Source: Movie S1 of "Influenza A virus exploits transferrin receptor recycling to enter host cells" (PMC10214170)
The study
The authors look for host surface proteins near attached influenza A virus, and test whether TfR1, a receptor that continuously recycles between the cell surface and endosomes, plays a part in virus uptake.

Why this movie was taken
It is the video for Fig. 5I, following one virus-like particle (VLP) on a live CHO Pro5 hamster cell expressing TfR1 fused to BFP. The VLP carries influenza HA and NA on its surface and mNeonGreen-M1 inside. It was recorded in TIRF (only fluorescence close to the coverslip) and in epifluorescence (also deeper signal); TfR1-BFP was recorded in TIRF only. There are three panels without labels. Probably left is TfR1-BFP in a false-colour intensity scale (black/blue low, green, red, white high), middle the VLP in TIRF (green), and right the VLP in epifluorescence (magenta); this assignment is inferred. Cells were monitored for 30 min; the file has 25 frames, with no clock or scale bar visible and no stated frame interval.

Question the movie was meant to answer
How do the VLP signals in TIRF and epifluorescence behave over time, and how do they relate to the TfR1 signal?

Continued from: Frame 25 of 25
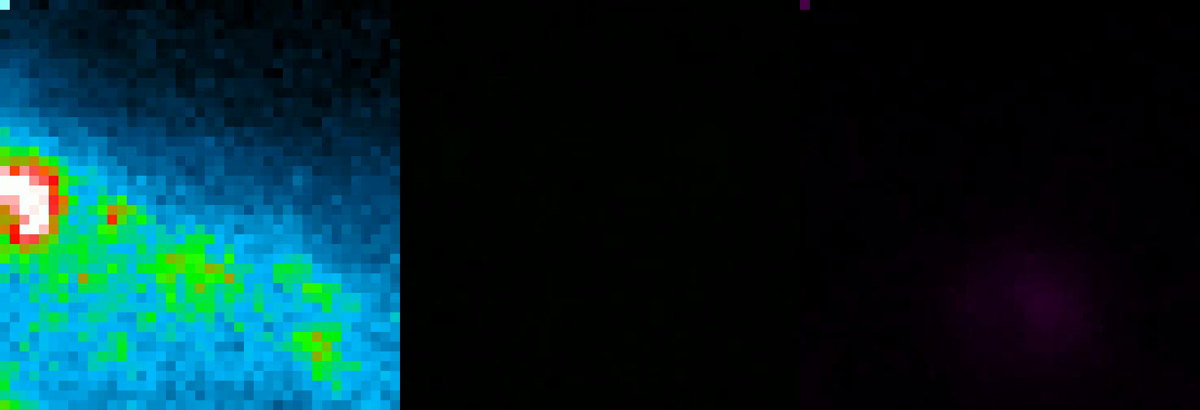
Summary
Influenza HA holds particles through many weak sialic-acid bonds, NA cuts those bonds, and TfR1 cycles continually between the surface and endosomes. Times are rough: about 1.2 min per frame if the 30 min were sampled evenly. The VLP arrives at the CHO cell margin in frame 3 (about 3 min), with mNeonGreen-M1 in both TIRF and epifluorescence. Through frame 17 (about 20 min) it stays near the ventral membrane, moving in short steps inward, sideways and back along the edge, so its attachment is mobile. TfR1-BFP spots lie close to its cell-facing side through most of frames 8–17, most strongly in frame 13 (about 15 min), but none stays with it throughout. In frame 18 (about 21 min) M1 falls to about a third in TIRF while epifluorescence stays strong, and the particle's steps lengthen. TIRF is nearly empty by frames 22–23 (about 26–27 min). The epifluorescence spot becomes dim and broad in frames 24–25 but keeps most of its total signal. The particle has therefore left the ventral membrane, probably in an endocytic carrier.

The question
The movie answers this partly. The VLP signals are fairly clear: both are present from frame 3, TIRF falls from frame 18 and is lost by frames 22–23, and epifluorescence outlasts it, slightly broadened in frames 22–23 and strongly blurred in frames 24–25. Bleaching or M1 loss explains that order poorly. Uptake is probable, but passage to the upper surface is not excluded.

The relation to TfR1 is suggestive but unresolved. In frames 8–17 a TfR1-rich spot lies on or just beside the VLP in nine of ten frames, roughly twice as often as at places displaced farther along the same edge. The spots are about as close when compared with neighbouring frames, so a TfR1-rich stretch of margin explains this as well as receptors moving with the particle. From frame 18 the VLP lies over relatively dim TfR1. Because TfR1 was imaged only in TIRF, receptors carried inward would disappear too. Other work reports about 70–80% less influenza uptake when TfR1 is depleted or removed (PMC12533913), but this movie cannot test that need.

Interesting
1. The VLP wanders along the margin, reversing direction, before it leaves, and it outpaces the cell edge. HA–NA exchange or diffusing receptors could move it; edge movement may add to this. Confidence is moderate for mobile attachment, low for the mechanism. Test: track many VLPs with an NA inhibitor such as oseltamivir carboxylate, or with actin disrupted.

2. TIRF and epifluorescence change in opposite directions in 12 of the 14 steps between frames 3 and 17. The particle may bob in height, perhaps in abortive pits or on ruffling membrane, but focus shifts could contribute, and the epifluorescence display is saturated at its peak. Confidence is low to moderate. Test: image clathrin or dynamin2 alongside the VLP, with fixed beads as focus references.

3. Departure seems to have two stages. As TIRF falls in frames 18–21, steps become about three times longer but run back and forth along the edge; they shorten again by frame 22, and the abrupt blur follows in frame 24. This could be a shallow carrier near the cortex, then transport deeper, perhaps along microtubules; in A549 cells, fast directed influenza motion was assigned to microtubules after uptake (PMC7371231). A loosened tether could also lengthen the steps. Confidence is low to moderate, from one particle. Test: fast volumetric imaging with Rab5, a pH-sensitive surface label on the VLP, and nocodazole.

